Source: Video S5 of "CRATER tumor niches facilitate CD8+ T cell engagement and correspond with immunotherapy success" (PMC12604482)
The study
The authors film immune cells in melanomas that arise within living, anaesthetised, intubated zebrafish, and ask how these cells interact with the tumour, with or without immune-stimulating treatment.

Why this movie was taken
It follows labelled immune cells at a tumour 24 h after injection of CpG ODN, a Toll-like receptor agonist, into the tumour. mitfa:mCherry (red) marks melanoma cells, some much brighter than others. CD8:EGFP (green) is a cd8a reporter; in this line it labels CD8+ T cells (about 10 µm) and also larger, dendritic-shaped myeloid cells (50-70 µm). Confocal 3D stacks, 2 µm spacing, were generally taken every 6-8 min. The movie has an 'Upper view' (scale bar 70 µm) and a 'Side view' (scale bar 50 µm). The printed clock is h:min:s, from 0:00:00 in the first frame to 5:09:34 in the last; it may restart between views.

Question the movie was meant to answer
How do the green cells behave at and near the tumour over several hours after treatment, and what, if any, contact do they have with red material?

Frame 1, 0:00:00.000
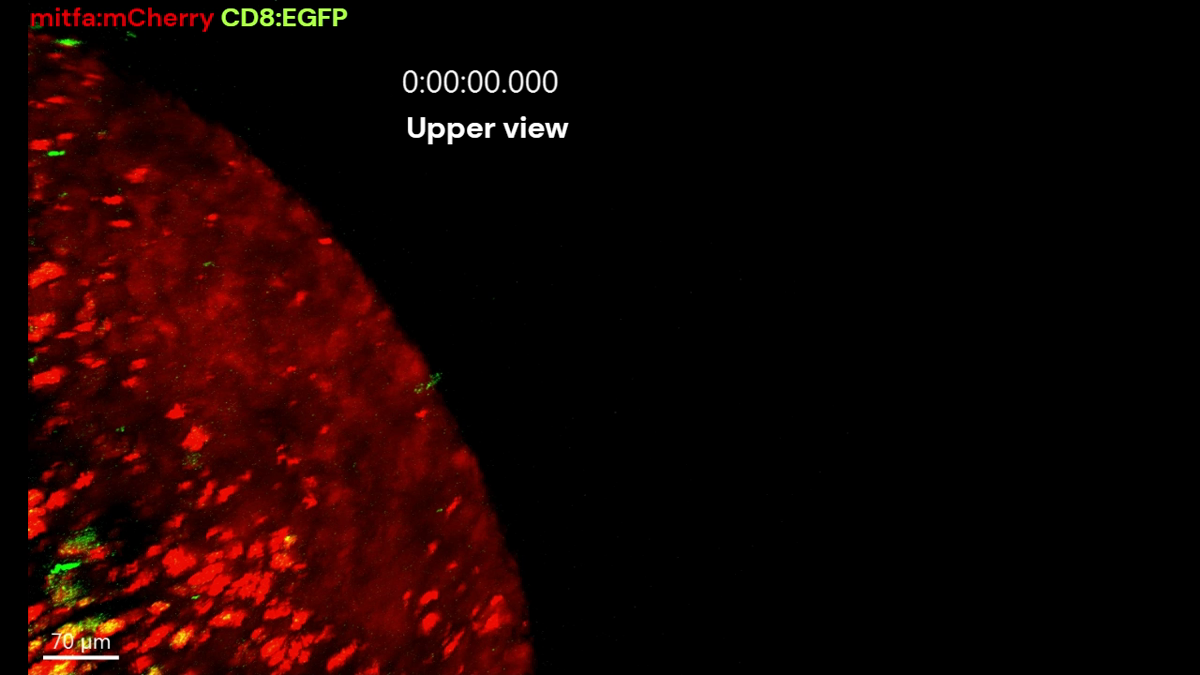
A melanoma is growing in a living zebrafish, and its cells express mCherry from the mitfa promoter of the pigment lineage. The tumour forms a broad, dim mass ending at a smooth curved margin, with much brighter melanoma cells scattered or clustered inside it, so reporter level varies widely from cell to cell. The cd8a reporter marks CD8+ T cells, which in general kill targets by direct contact, and larger dendritic-shaped myeloid cells, which could sample tumour material. CpG ODN mimics microbial DNA; fish sense it through the Toll-like receptors TLR9 and TLR21, which are expressed in many tissues (PMC6375897), and in mammals this activates dendritic cells and macrophages, whose cytokines promote cytotoxic T-cell responses. The movie asks what these cells do at the tumour a day later.

At this starting point, EGFP+ cells are sparse. A few small ones lie among melanoma cells, and one sits at the tumour margin. Beside a gap in the mCherry+ tissue, a bright, elongated cell about 30 µm long lies between larger, granular EGFP patches. Its length exceeds a rounded T cell's, but a stretched T cell remains possible. Some patches overlap mCherry, which could mean contact, uptake, superimposed depths or autofluorescence. One time point cannot show motility or separate these.

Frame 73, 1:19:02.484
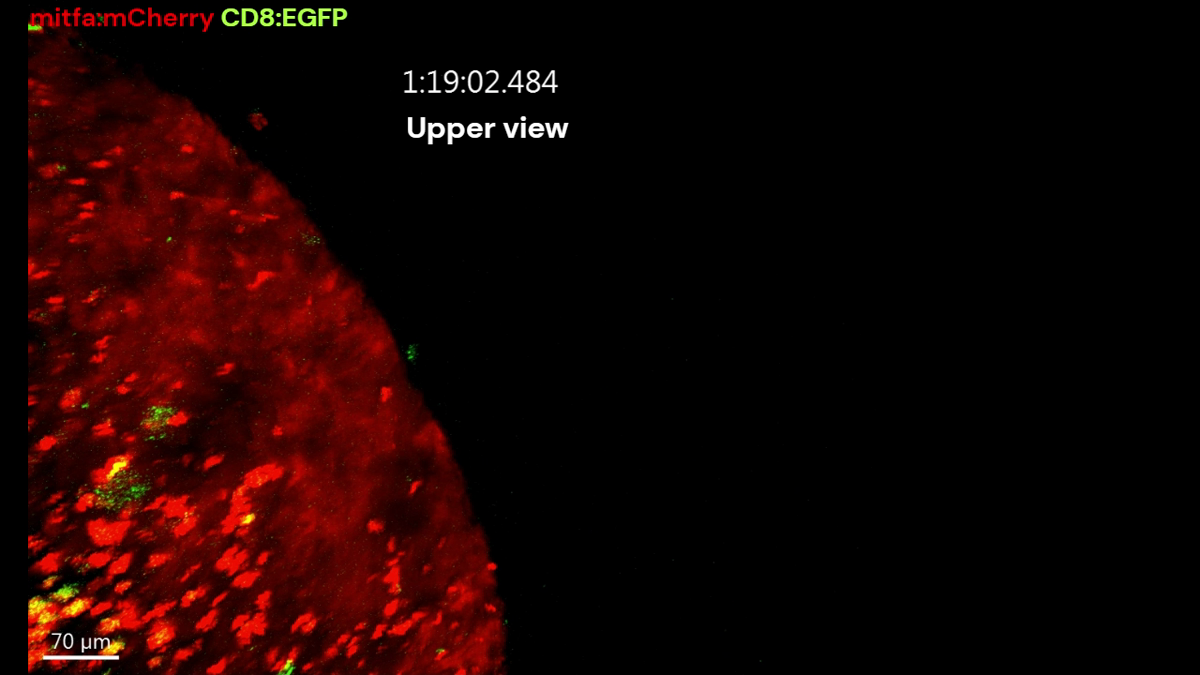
The EGFP+ cells beside the gap stay together as a group, and their elongated member ends the interval overlapping melanoma material. This bright cell stays against one granular patch for over an hour while it bunches up, re-extends and becomes beaded, so it is actively remodelling its shape. EGFP/mCherry overlap rises from 1:12 and is strong by 1:19, where this cell meets an mCherry+ cell. That fits close contact or early uptake, but superimposed depths remain possible, and the melanoma cell shows no visible loss.

The two granular patches separate from about 45 to 70 µm, mostly in the first 26 minutes, then nearly keep that spacing. The group shifts more than 100 µm and the gap travels with it, while melanoma cells drift about 40 µm in a different direction. mCherry returns where the gap has been, so the gap is probably not an empty pocket fixed in the tumour; a shadow or indentation made by a separate, moving tissue layer would explain it better. That layer may carry the immune cells too, so their shift should not be read as crawling speed. The lasting patches suit large, slow myeloid cells better than scanning T cells, though autofluorescence is not excluded. A small EGFP+ cell remains at the tumour margin.

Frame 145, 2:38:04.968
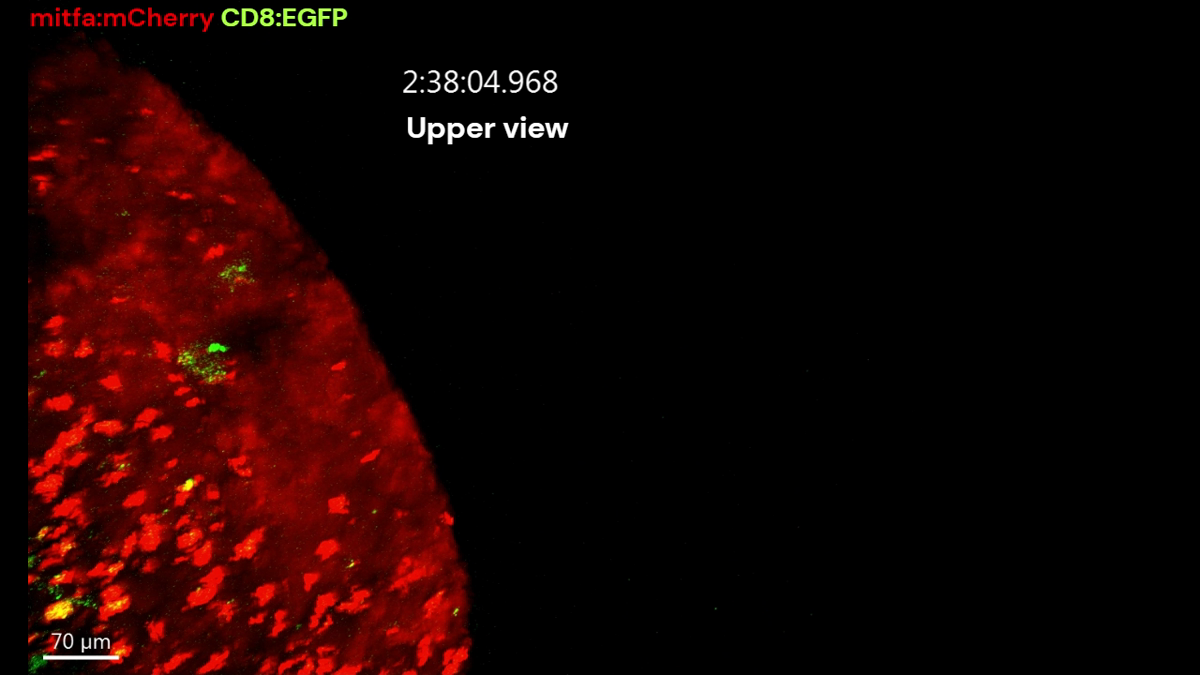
The elongated EGFP+ cell overlaps melanoma mCherry only on and off while it keeps its association with the granular patch. At 1:25 it stretches into a beaded strand and most overlap disappears; overlap returns at 1:32 and is largely gone by 1:45. Such switching between consecutive stacks weakens the earlier suggestion of uptake and favours fleeting contact or superimposed depths. The cell then bends, beads and compacts by 2:38, still beside one partner. That partner is probably a myeloid cell, and prolonged T cell–myeloid contact is possible, but marker and shape cannot establish it.

A second EGFP+ cell, well away from this pair, makes the fastest move so far. It stays almost in place until 2:18, then similar bright cells appear about 65 µm away at 2:24 and a further 75 µm along at 2:31, and none is there at 2:38. If this is one cell, it runs at about 10-12 µm/min, much faster than the means of 1.4-4.3 µm/min reported for T cells in a mouse melanoma (PMC7387409).

Both patches travel about 140-150 µm with the gap, leaving many bright melanoma cells behind, so crawling remains unproven for them. A compact double-positive object persists among melanoma cells, fitting stable contact, retained material or autofluorescence. The EGFP+ cell at the margin stays until about 2:11, then is no longer visible.

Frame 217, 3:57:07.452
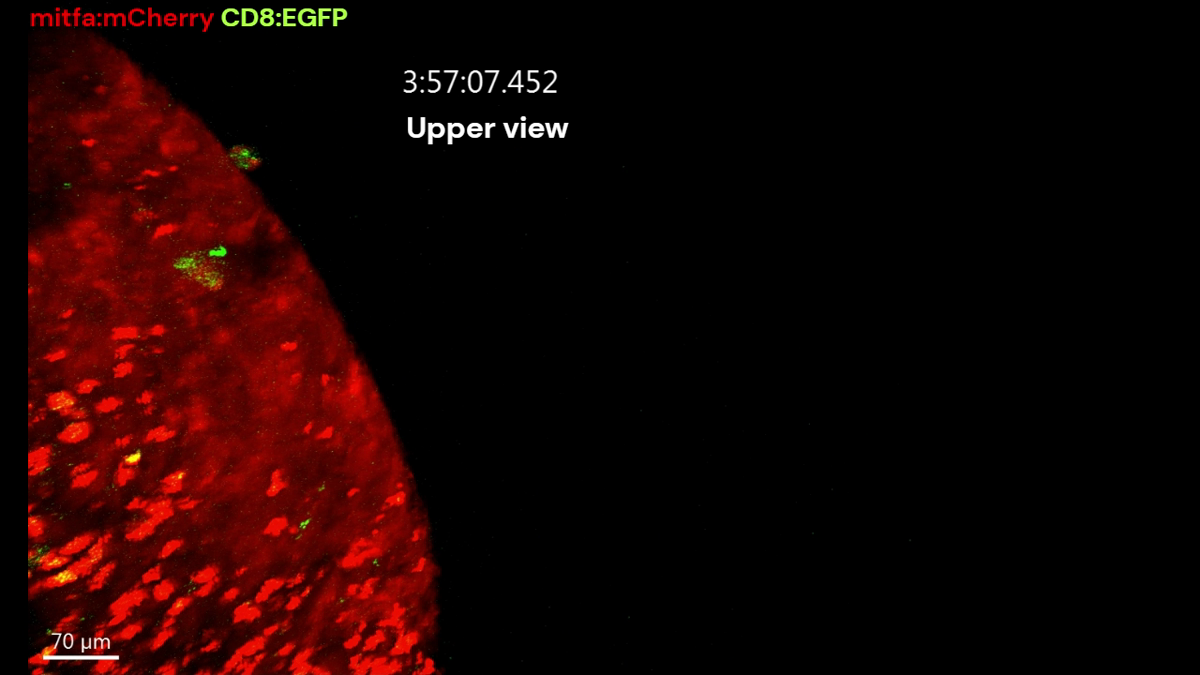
The granular EGFP+ patches keep being carried outward, and the leading one reaches the tumour margin by 3:30 and lies just beyond it by 3:57. Its partner follows beside the gap. Their separation grows only from about 85 to 105 µm over the interval, roughly 0.3 µm/min, continuing the slow spreading seen since the start. A stretching or sliding tissue layer could produce this, so active myeloid migration is possible but not shown. The leading patch still carries mCherry speckles outside the melanoma, where underlying tumour cells cannot explain the overlap. This strengthens the case for internalised or attached tumour material, but broad-spectrum autofluorescence remains possible.

The bright elongated cell keeps its partner throughout, repeatedly extending, bending and beading. The partner patch narrows by 3:04 and spreads again by 3:17, as a dendritic-shaped cell remodelling or turning might. Nearer the margin, a small, thin EGFP+ cell can be followed among the melanoma cells, with others appearing nearby; its shifting position and outline are compatible with T-cell scanning. The compact double-positive object persists, and no melanoma-cell killing is evident.

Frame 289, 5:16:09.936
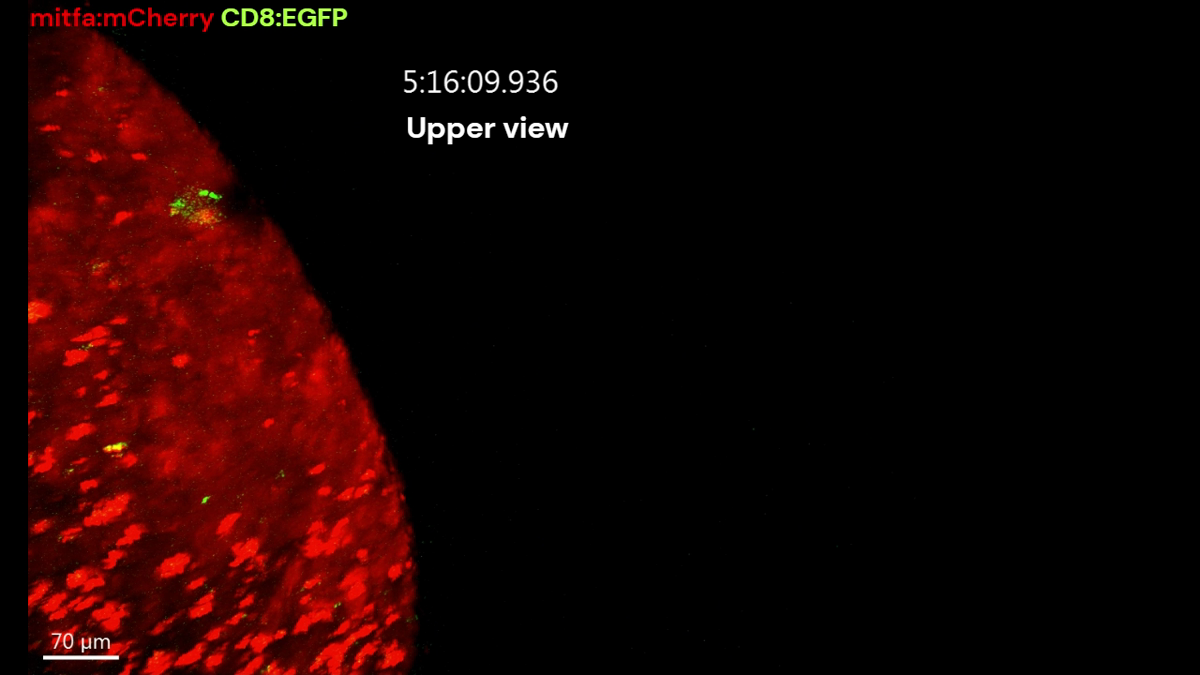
A small EGFP+ cell now makes a clear, temporary contact with a melanoma cell, as a scanning T cell would. The approximately 10 µm cell closes in by 4:10, touches the melanoma cell at 4:16, overlaps it at 4:23-4:36, slides to its edge at 4:43 and is leaving by 4:49, then moves tens of micrometres away. Successive stacks link these sightings into one track, giving about half an hour of apparent contact. The mCherry+ cell remains afterwards, so no killing is evident, though overlap alone cannot prove that the membranes touched.

The leading granular patch sits farther beyond the margin and fainter at 4:10, then is absent by 4:23. Shedding, passive detachment, exit from the imaged volume and migration are all possible, and this uncertainty weakens its speckles as evidence of uptake by a living cell.

The elongated cell keeps its partner, stretching across it by 5:03 and looking beaded at 5:16. Both still travel with the gap, which now notches the tumour margin. The gap has crossed tissue that carried mCherry before and after it passed, so a shadow or indentation from the moving layer fits better than a hole in the melanoma. The partner's mCherry-rich region could be tumour material or underlying melanoma. The compact double-positive object persists.

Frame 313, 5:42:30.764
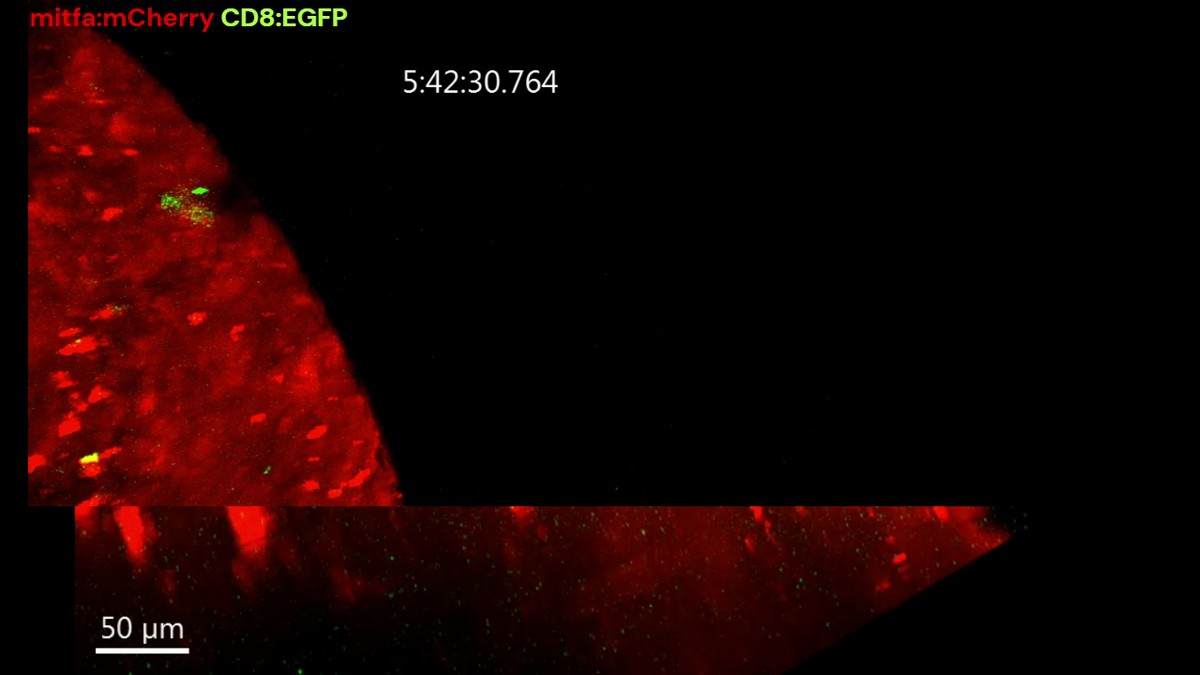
A small EGFP+ cell keeps crawling through the melanoma, now with better evidence that it moves under its own power. Measured against a neighbouring melanoma cell, it travels about 30 µm between 5:16 and 5:35, changing from compact to thin and curved, then to a branched, fragmented outline. About 1.5 µm/min with continual reshaping fits a scanning T cell, though the reporter cannot prove identity. It makes no sustained melanoma contact here, and the inserted side view covers its expected position at 5:42.

A second small, thin EGFP+ cell stays nearly in place, so motility differs between cells. Beside the gap, the bright cell retracts from a beaded strand to a compact body by 5:42, still with its partner. The partner's mCherry-rich region weakens while its EGFP speckles remain, arguing against a large, stable engulfed cargo, although depth shifts could contribute.

The double-positive object persists. The side view shows no clear EGFP+ cell yet, so depth contact remains untested.

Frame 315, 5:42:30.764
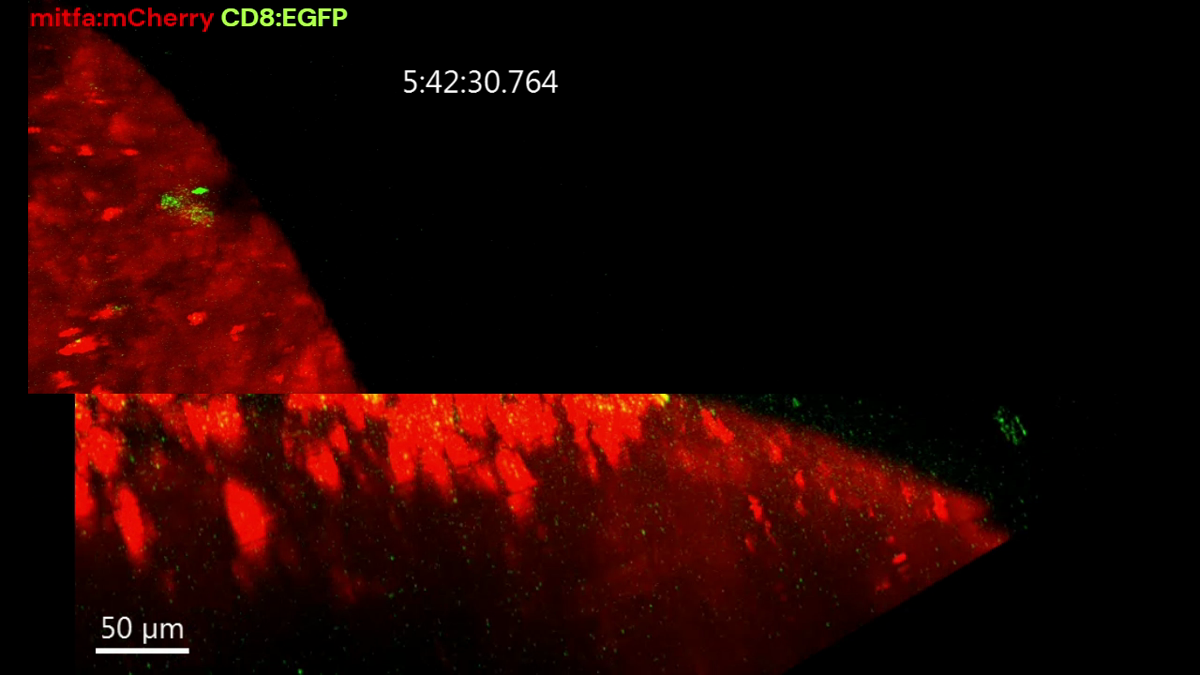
No biological time passes here in the view from above: its clock stays at 5:42:30 while the side view is uncovered, so the new information is about depth, not behaviour. The brightest melanoma cells crowd into a superficial layer, with dimmer mCherry below. Weaker signal at depth probably includes light loss in pigmented tissue, so it need not mean fewer melanoma cells, and the columnar shape of the bright cells may be axial blur.

A granular EGFP+ patch about 15-20 µm across lies clear of the tumour surface, just beyond its margin, without obvious mCherry. It resembles the small EGFP+ cell that sat at the margin during the first two hours from above, which would mean that the side view shows an early time point. It could be a T cell or a myeloid cell.

A small, strongly double-positive spot sits at the edge of the bright layer, where contact, uptake or autofluorescence are all possible. The scattered EGFP specks look like detector noise rather than infiltrating cells. The earlier impression of a side view lacking clear EGFP+ structures came from its partial exposure.

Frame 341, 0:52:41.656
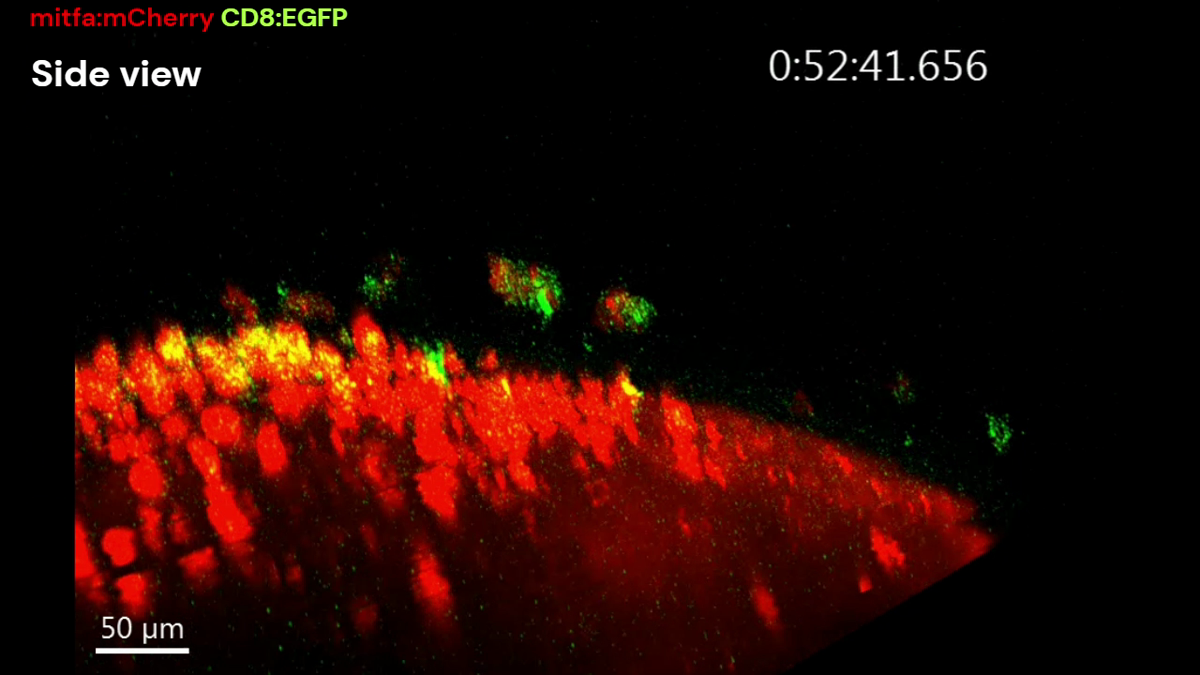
The EGFP+ group followed from above proves to lie over the melanoma rather than within it. The clock has restarted, so this side view covers 0:26-0:52, probably of the same recording. Two granular patches, about 55 µm apart here, sit above the bright melanoma layer, perhaps in overlying skin. An elongated EGFP+ cell hangs from one and by 0:52 has tucked against its lower edge, again remodelling beside a stable partner. The patches carry mCherry although a dark space separates them from the melanoma. That favours attached or ingested tumour material over superimposed depths, but autofluorescence remains possible.

At the melanoma surface, another EGFP+ cell becomes clearer of mCherry by 0:46-0:52, fitting a shift along its neighbours. The overlap across the superficial melanoma cells stays broad and steady, as does the compact double-positive object, so neither shows active engulfment. Similarly bright mCherry cells elsewhere are much poorer in EGFP, which argues against simple bleed-through, although saturated mCherry limits that comparison. A beaded EGFP+ strand roughly 45 µm long appears only at 0:46, perhaps a fast cell caught between optical sections.

The outermost EGFP+ patch, just beyond the margin and without obvious mCherry, fits the small cell seen at the margin from above.

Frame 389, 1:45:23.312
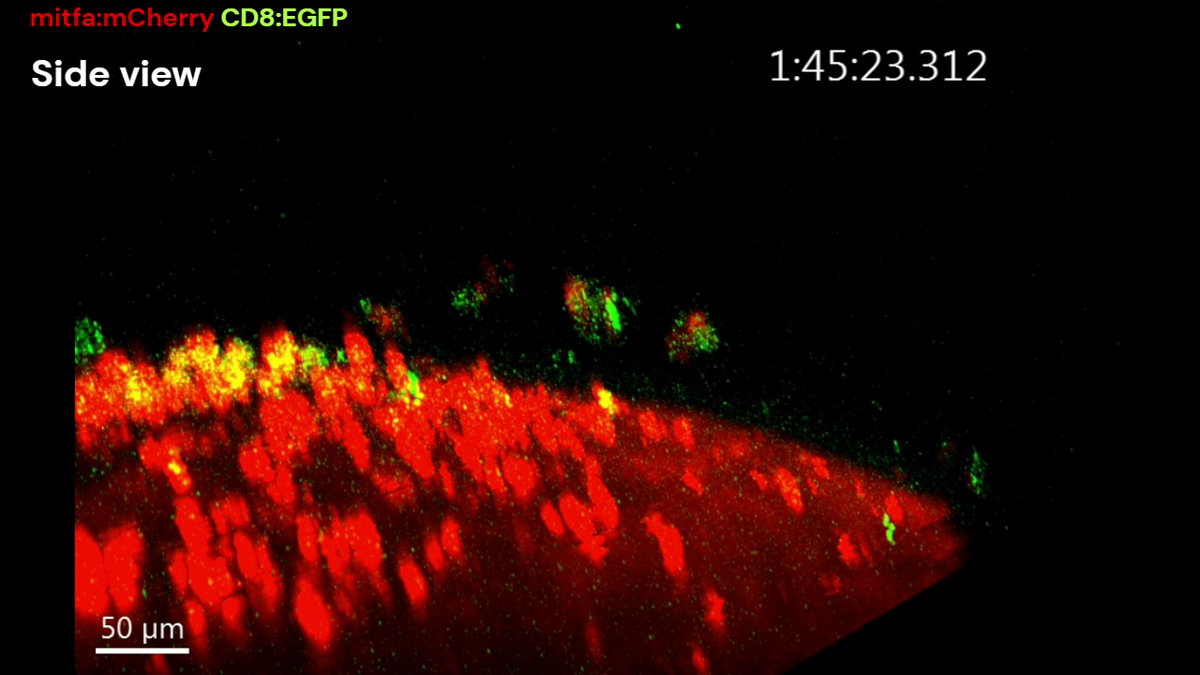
The tissue above the melanoma slides across its surface, carrying the EGFP+ group along. The two granular patches advance nearly 40 µm toward the tumour margin at almost constant spacing, and smaller patches move with them, while superficial melanoma cells and the margin shift about 14 µm the opposite way. Such coherent movement fits an overlying layer, probably skin, sliding over the tumour better than each cell crawling.

Within that layer, the elongated cell flattens, curves and then stands upright against its partner, so it is actively remodelling. A dark gap separates it from the melanoma throughout. If this is the same cell, the "contact" I inferred from above at 1:19-1:32 was probably superimposed depths or the partner's own mCherry.

The EGFP+ cell at the melanoma surface instead moves with its neighbours and keeps its apparent contact, without evident killing. By 1:45 a thin EGFP+ cell, roughly 15 µm long, appears inside the tumour near the margin, compatible with a scanning T cell. A deeper double-positive spot also brightens, but uptake is unproven.

